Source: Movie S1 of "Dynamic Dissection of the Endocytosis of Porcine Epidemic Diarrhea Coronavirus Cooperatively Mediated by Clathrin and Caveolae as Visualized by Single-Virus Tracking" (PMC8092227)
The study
The authors label single PEDV particles and host-cell proteins with different fluorescent colours and track them in living Vero CCL81 cells (monkey kidney line) to study the early steps of infection.

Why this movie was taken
It is part of the single-virus tracking of PEDV in cells with labelled clathrin. Red: PEDV, its envelope labelled with the lipophilic dye DiD. Green: clathrin light chain tagged with EGFP (Cla-EGFP), marking clathrin-coated structures. Four separate recordings, a to d, are shown side by side; all have the same labels and no drug or mutant is mentioned. For tracking, virus was added at MOI 50, held at 4°C for 30 min to synchronise infection, then imaged at 37°C, probably by confocal microscopy (60x). Frames were deconvolved and Gaussian-filtered. No clock or scale bar is visible in the frames supplied; the frame interval is not stated, and playback contains many repeated frames.

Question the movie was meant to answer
How does each virus particle move over time, and how does the clathrin signal at its position behave in each of the four recordings?

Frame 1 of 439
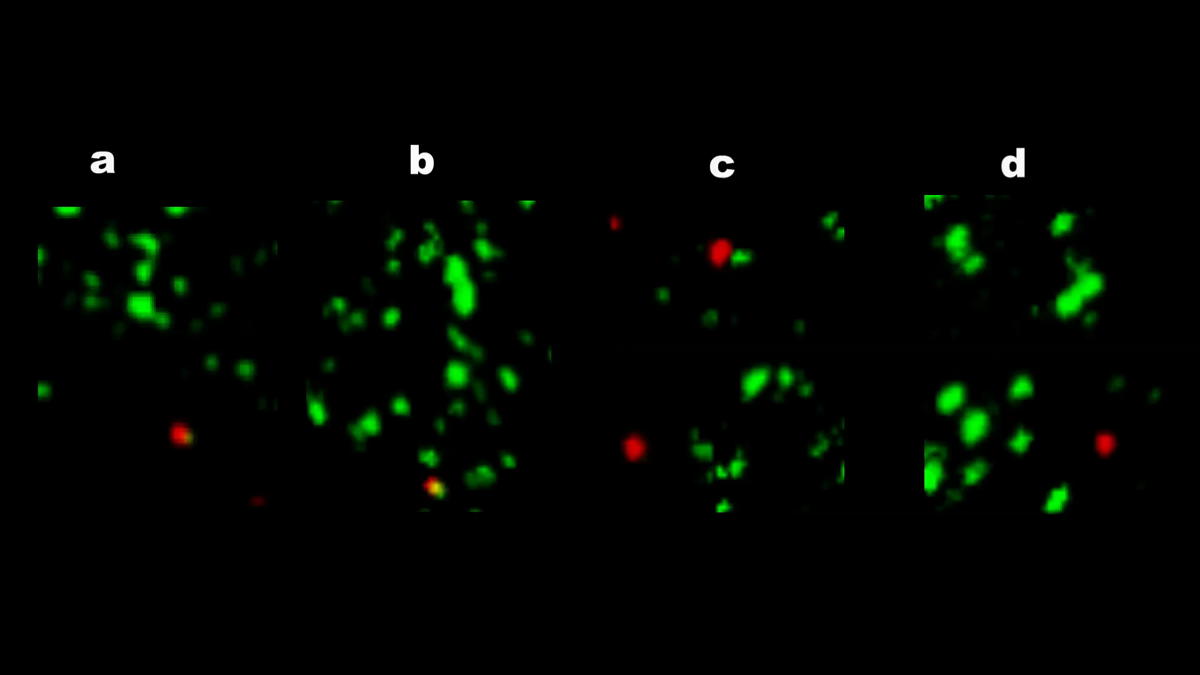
PEDV is an enveloped coronavirus that must cross the plasma membrane of these monkey kidney cells, and one possible door is clathrin-mediated endocytosis. In mammalian cells generally, adaptors recruit clathrin triskelia to the inner face of the membrane, where they assemble into a lattice around a growing pit. Dynamin then cuts the vesicle free, and the coat is stripped within seconds, the whole cycle usually taking about a minute. A virus using this route should gain clathrin at its position, then lose it and move off; a virus using another route should stay clathrin-negative. The experiment tests this by following DiD-labelled particles among Cla-EGFP structures.

At the start, the cells already hold many clathrin assemblies. The small spots are probably individual pits or vesicles, while the larger patches could be clustered pits, flat lattices or clathrin on endosomes and Golgi. The particles differ in their relation to clathrin: those in a and b partly overlap a clathrin signal, one in c sits beside a spot, and the lower one in c and the one in d have none. Overlap at this resolution shows proximity, not capture, and with no membrane marker it is unknown whether any particle is already inside.

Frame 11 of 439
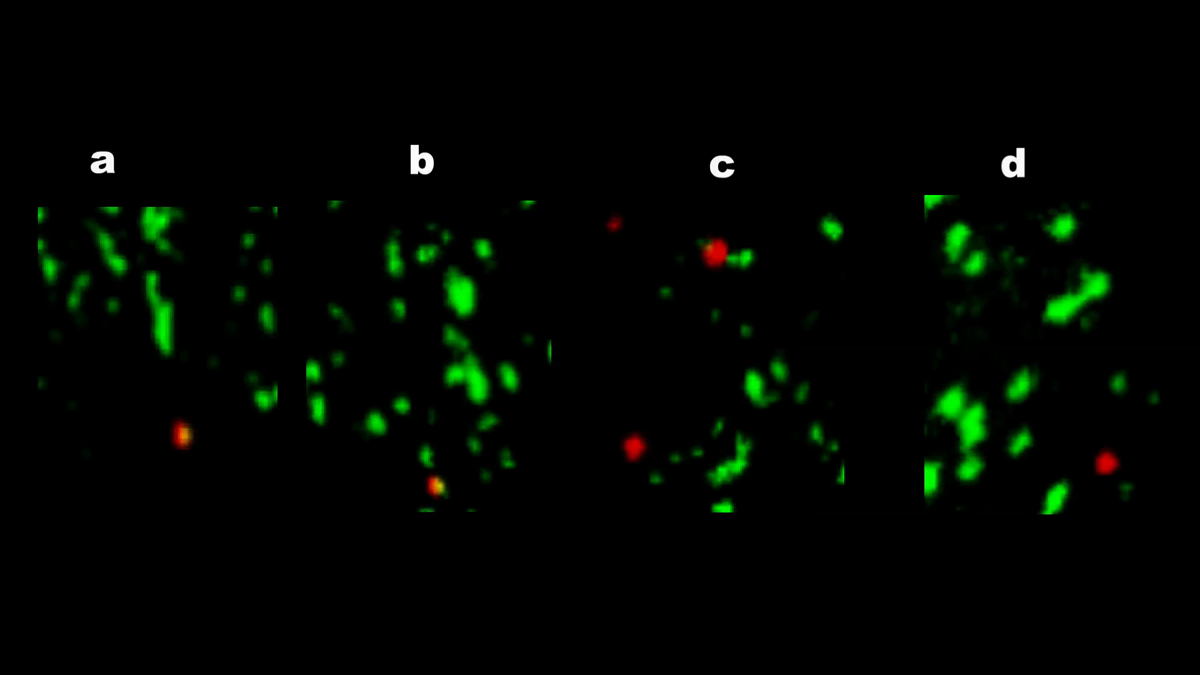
The particles in a and b are keeping company with clathrin, probably at the same pit or vesicle, because each holds almost still and keeps its overlapping Cla-EGFP signal. In a, this happens while most other clathrin structures in the cell move, merge or vanish, so a chance crossing is less likely. The overlap shifts between edge and centre of the particle, but this is no larger than frame-to-frame flicker, so it does not show the coat growing.

In a, the large clathrin bodies reshape so strongly that stable flat lattices are unlikely there; endosomal or Golgi clathrin fits better, though a focus shift could contribute.

The upper particle in c stays beside its clathrin spot without being covered. The lower one remains bare, although small spots appear nearby. The particle in d steadily shifts while the large clathrin patches around it largely hold their places, so it is moving without detectable clathrin, perhaps by drifting on the membrane or being carried inside.

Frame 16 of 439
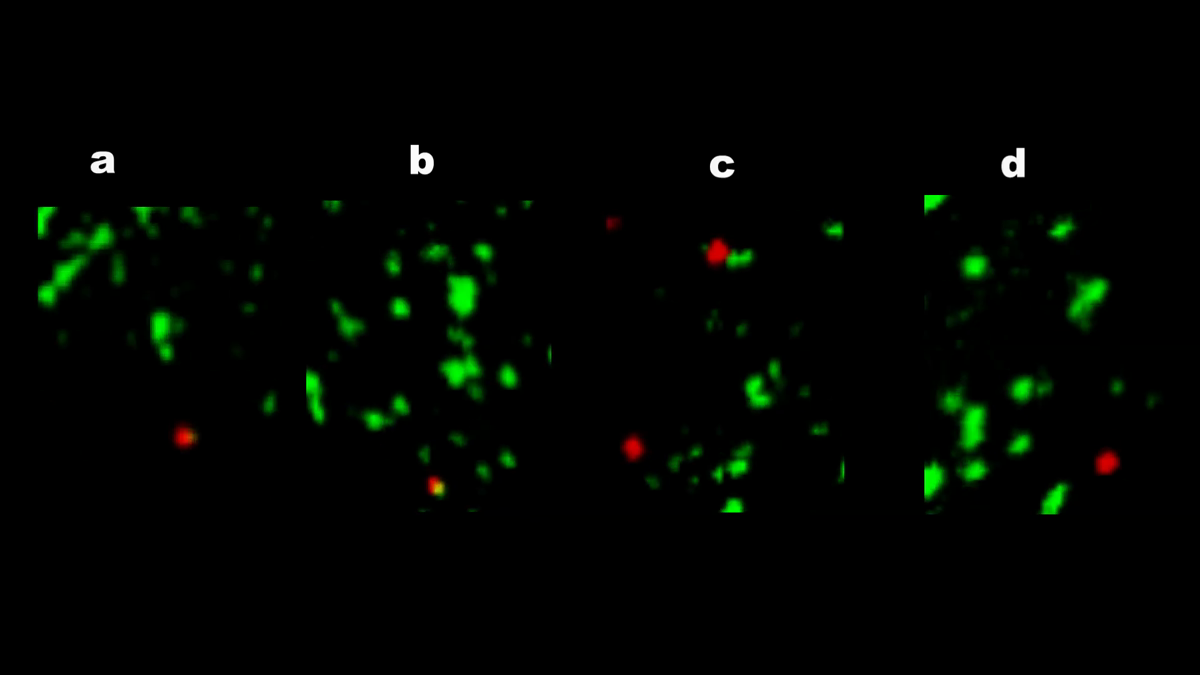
The clathrin at particle a has weakened. Cla-EGFP that lay across the particle in the last frame is now a faint rim on one side, while the particle has barely moved. This could be the start of coat loss, or the particle and its pit slipping slightly apart or out of focus. It is a single recorded step within the earlier flicker, so it is not yet uncoating. Particle b keeps its off-centre clathrin signal and stays put, consistent with a lasting association.

In c, the upper particle still abuts its neighbouring clathrin without being covered, and the lower one stays bare although small clathrin spots lie nearby.

Particle d has paused, still without detectable clathrin. The large bodies in d now reshape too: a two-lobed one shortens and a neighbouring pair becomes one spot. My earlier picture of stable patches there therefore held only briefly; they are probably mobile endosomal or Golgi clathrin, or are partly leaving the focal plane.

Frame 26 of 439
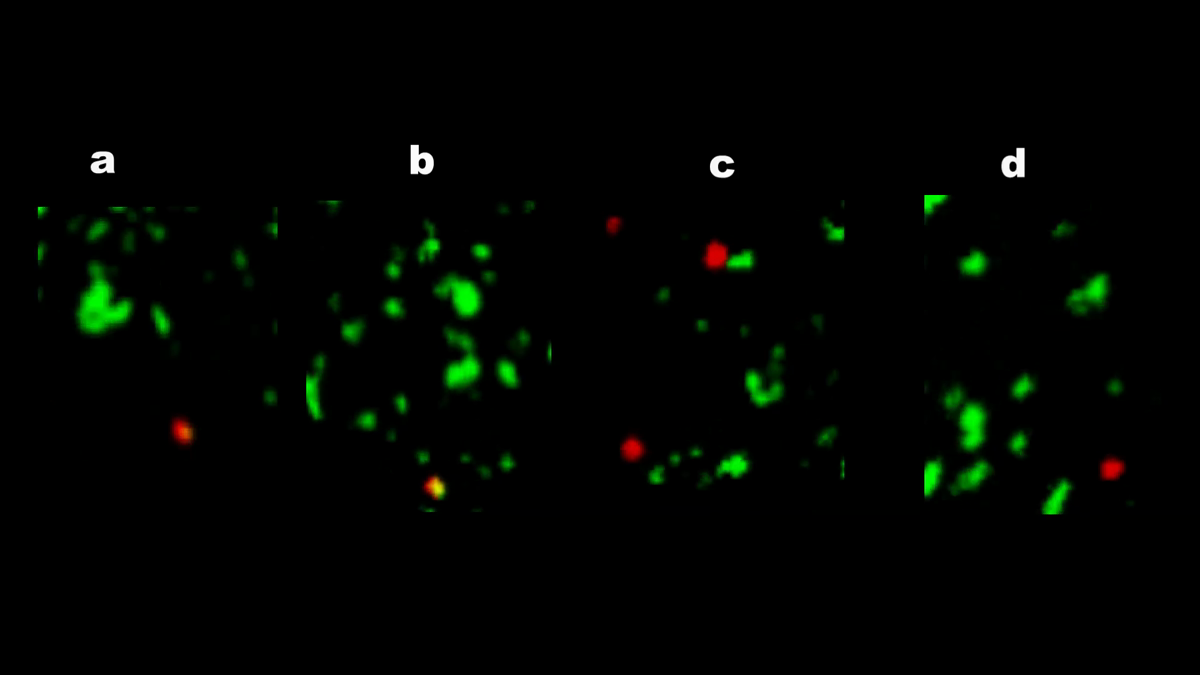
Particle a still has its clathrin: Cla-EGFP regains a compact bright spot on the particle, then dims to a weaker, more central overlap. The fading I raised as possible coat loss was therefore fluctuation, perhaps from small shifts of virus and pit relative to each other or to the focal plane. Particle b behaves similarly, its clathrin dipping and then brightening while it stays put. Both pairs look lasting, but neither shows steady coat growth or release.

Elsewhere in cell a, elongated clathrin bodies give way to scattered spots, then to one large lobed mass. That suits mobile endosomal or Golgi clathrin, but the structures change too much between recorded steps to follow, so true fusion cannot be told from bodies crossing or entering focus.

In c, the upper particle still abuts its clathrin neighbour and the lower one remains bare. Particle d creeps onward after its pause, still without detectable clathrin, among patches that mostly hold their places.

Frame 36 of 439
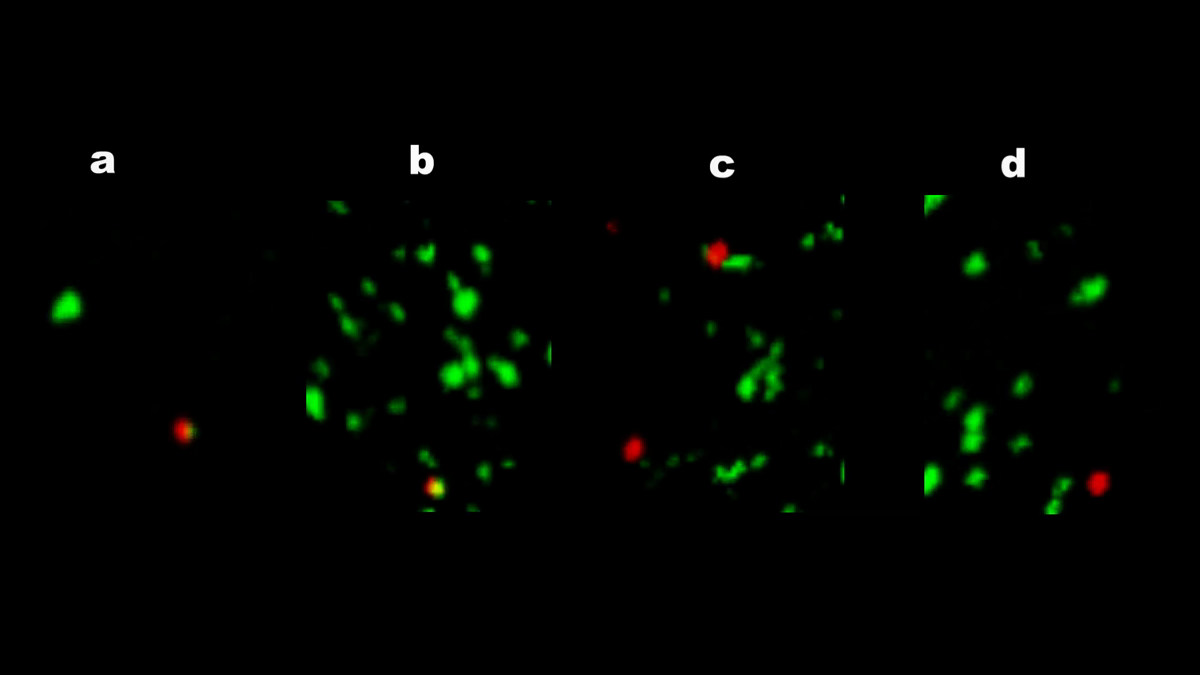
Particle a keeps its clathrin while nearly all the other clathrin in that field disappears, leaving one large body. So many structures uncoating together is unlikely; they probably left the focal plane, or the image scaling changed. The Cla-EGFP at the particle's edge survives this, which strengthens the case that virus and coat share one site. Particle b also stays put with its off-centre clathrin, and neither coat shows sustained growth or loss.

In c, the upper particle's clathrin neighbour dims, then reappears as an elongated body against it, and a faint clathrin rim now shows on the particle's opposite side. This could be a coat beginning to assemble at the virus, or a passing spot; one recorded step cannot tell. The lower particle remains bare. A small third particle, which I had not counted, fades, probably leaving focus.

Particle d moves toward a clathrin body that has broken into smaller spots, but a gap remains, so it has not yet met clathrin.

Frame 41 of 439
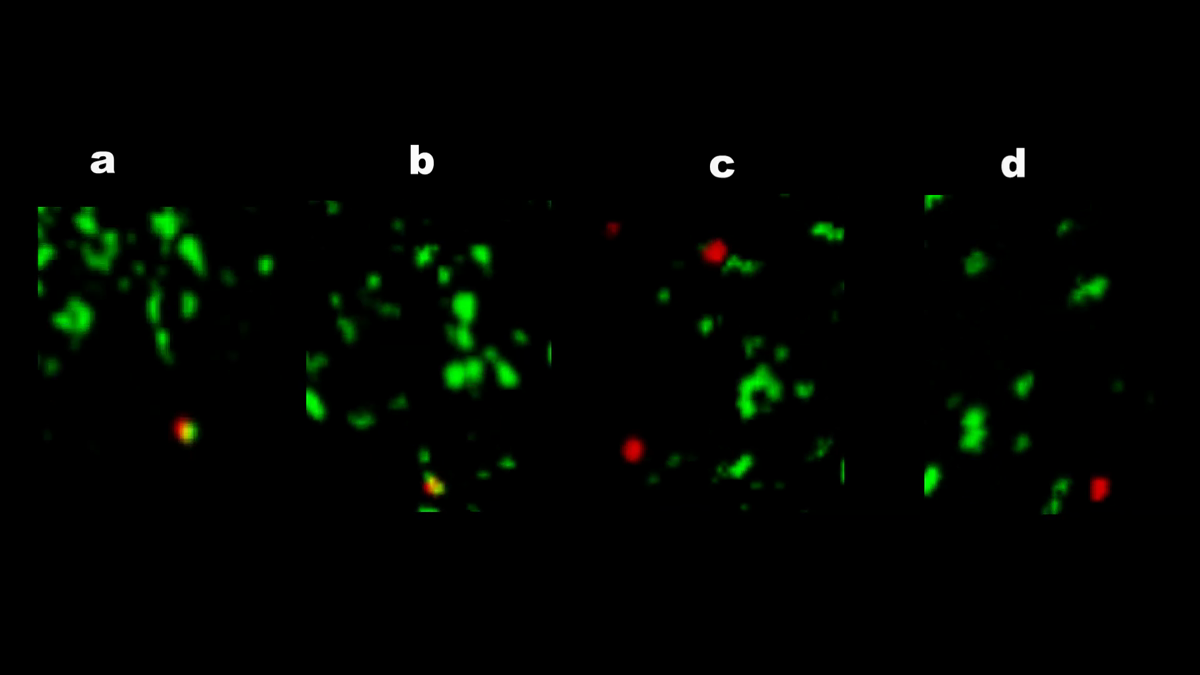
The many clathrin structures missing from cell a return together in one recorded step, including curved and elongated bodies. Cells could not plausibly rebuild so many coats at once, so this supports a focus or scaling change over mass uncoating. Cla-EGFP at particle a brightens in the same step, so that gain cannot be read as coat growth; what holds is that virus and clathrin still share a nearly fixed site. Particle b also stays put, its clathrin spreading over more of the particle and then dimming, again without steady gain or release.

In c, the rim I raised as a possible new coat has nearly faded, and the neighbouring body is dimmer and broken up, which favours a passing association. The lower particle stays bare. The small third particle is still present, so it has not left focus as I suggested. Nearby clathrin now forms an open arc, perhaps around an endosome or Golgi element.

Particle d barely moves and remains separate from the adjacent clathrin, while a few other spots in its field dim or vanish.

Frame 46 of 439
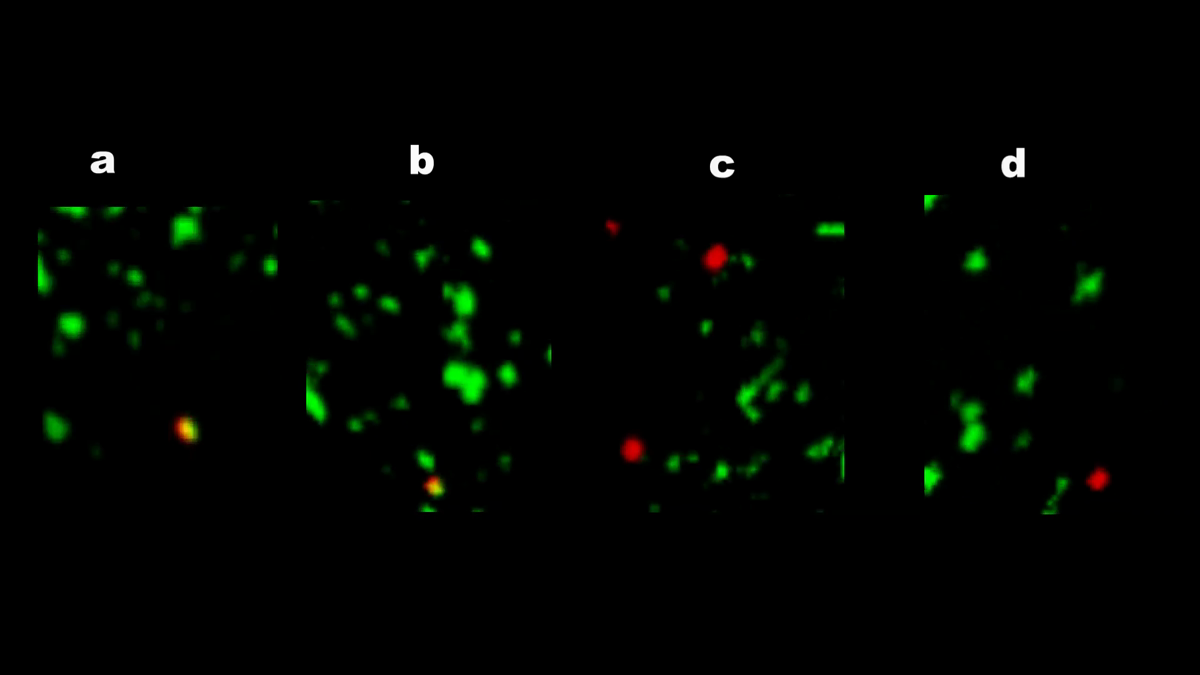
Particle a now carries more clathrin than at any earlier point. Over the last two recorded steps its Cla-EGFP averages nearly three times the earlier level, and in the second it rises further while the clathrin around it becomes dimmer overall: curved and elongated bodies give way to compact, mostly fainter spots and a few large ones. A field-wide change in focus or scaling would not brighten the virus alone, so clathrin may be accumulating at its nearly fixed site, though the signal is noisy and a small vertical shift of the pit could also raise it.

Particle b also keeps its clathrin over two recorded steps, while two larger bodies in its field draw together into one lobed mass.

In c, the upper particle's clathrin neighbour shrinks to small, weak spots. The particle shows no gain as this happens, so that clathrin was probably not coating it, which further supports a passing association. The open arc breaks into a slanting strand and fragments, as a mobile endosomal or Golgi element might. The lower particle stays bare beside shifting spots.

Particle d moves slightly, still without detectable clathrin, and remains separate from the thinning strand beside it.

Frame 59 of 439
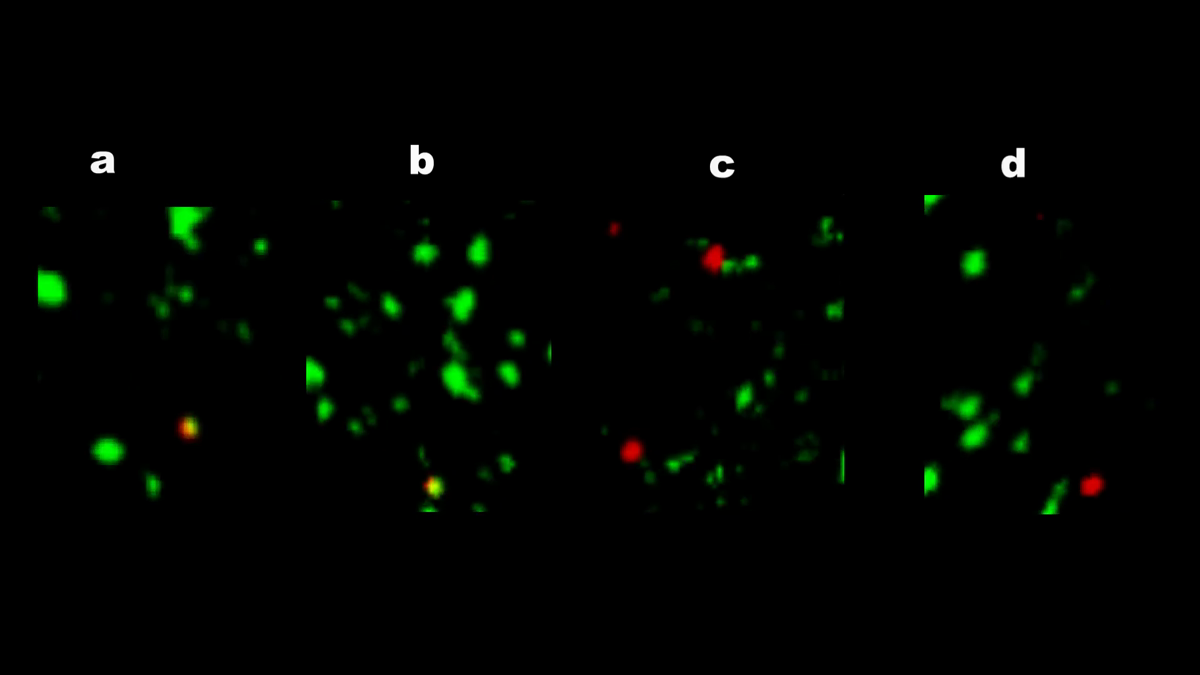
Particle a holds its clathrin through another near-complete loss and partial return of the surrounding structures. Its Cla-EGFP dims as the field empties and recovers as large bodies reappear, so focus or scaling may affect both. Yet even at its weakest here it exceeds every value before the recent gain, so the extra clathrin at the almost stationary virus persists, as expected of a maturing pit. Particle b's clathrin brightens, weakens, then covers more of the particle. It briefly touches the spot above, which later thins; the back-and-forth is still too large to show whether clathrin is being added.

In c, clathrin returns beside the upper particle as an elongated, then beaded body touching its edge. This repeated return to the same side weakens my reading of a passing association; a nearby clathrin-rich site is possible, though the virus is still not covered. The slanting strand breaks into dimmer spots, and the lower particle stays bare.

Particle d creeps toward the thickening clathrin strand, still without detectable clathrin, while a body farther away splits and fades.

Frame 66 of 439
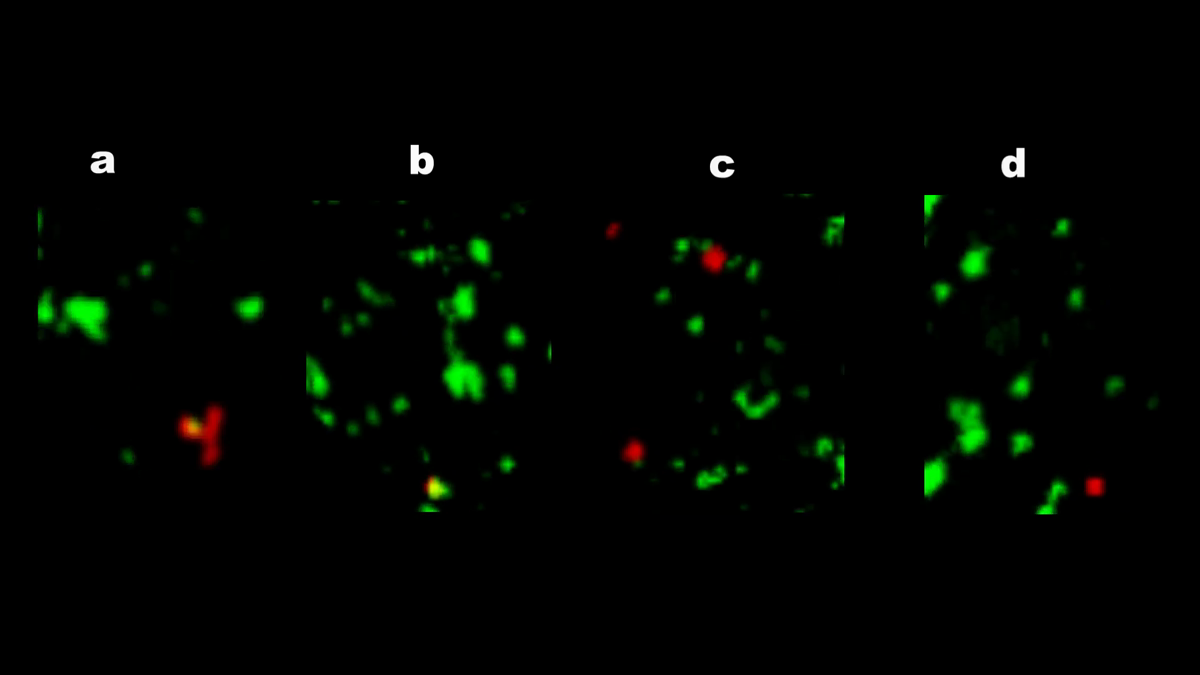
Particle a is abruptly joined by a second, forked or elongated DiD-positive body, which appears against it within one recorded step. The original particle keeps its place and some weak Cla-EGFP, whereas the newcomer carries no detectable clathrin. It may be one or two other virions arriving from outside the focal plane, one of them perhaps smeared by fast movement, or a DiD-containing membrane compartment. Splitting of particle a is less likely, since its own signal is not visibly depleted. Nothing here shows clathrin release or fusion.

Particle b is gaining clathrin. The signal covers most of it, then shifts back off-centre, but its average is now about twice that of the first recorded steps, while the other clathrin in that cell has not brightened. This suggests a coat growing around the stationary virus, although small vertical shifts could add to it.

In c, clathrin beside the upper particle fades on its usual side while spots appear opposite, then small spots flank both sides. This weakens my idea of a fixed one-sided site; mobile clathrin around an uncoated virus fits better. The lower particle stays essentially bare, and a clathrin arc forms again between the two.

Particle d barely moves and remains clathrin-negative, while two nearby clathrin bodies become one lobed mass.

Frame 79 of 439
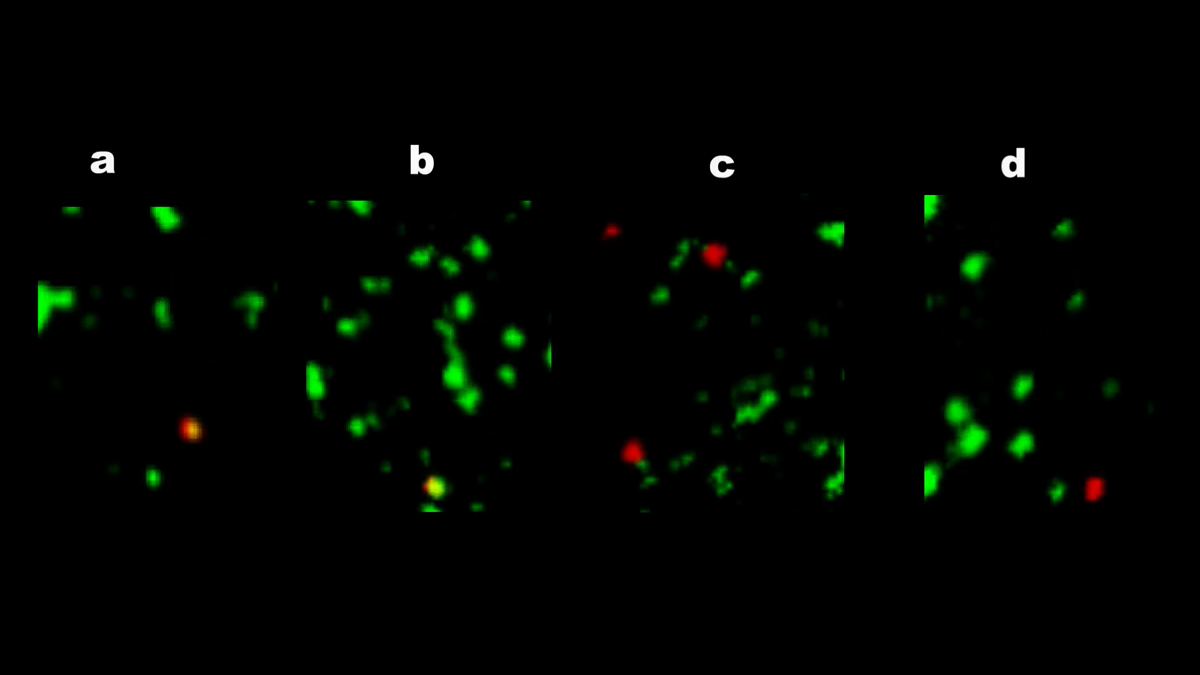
Particle a loses its forked companion in a single recorded step, yet keeps its own place and clathrin. So brief a visit fits loosely held virions, or a DiD-containing compartment, passing through the focal plane better than stable clustering or fusion, and the original particle's persistence further weakens splitting. Its Cla-EGFP brightens centrally to about its earlier peak as the companion leaves, then dims somewhat, still well above the level of the first recorded steps. This keeps the idea of a maturing pit alive, but swings this large do not trace steady growth.

Particle b stays with its clathrin, which ends up covering more of it and remains at nearly twice its starting level, so the recent gain is holding. Nearby, a long clathrin-bearing body thins and becomes beaded, perhaps a tubular endosomal or Golgi element remodelling.

In c, clathrin spots still flank the upper particle without covering it. The arc breaks into a patchy cluster, and small spots now lie against the lower particle's edge, so far only proximity.

Particle d hardly moves and remains clathrin-negative, while the strand beside it shrinks to a compact spot, with no transfer of clathrin to the virus.

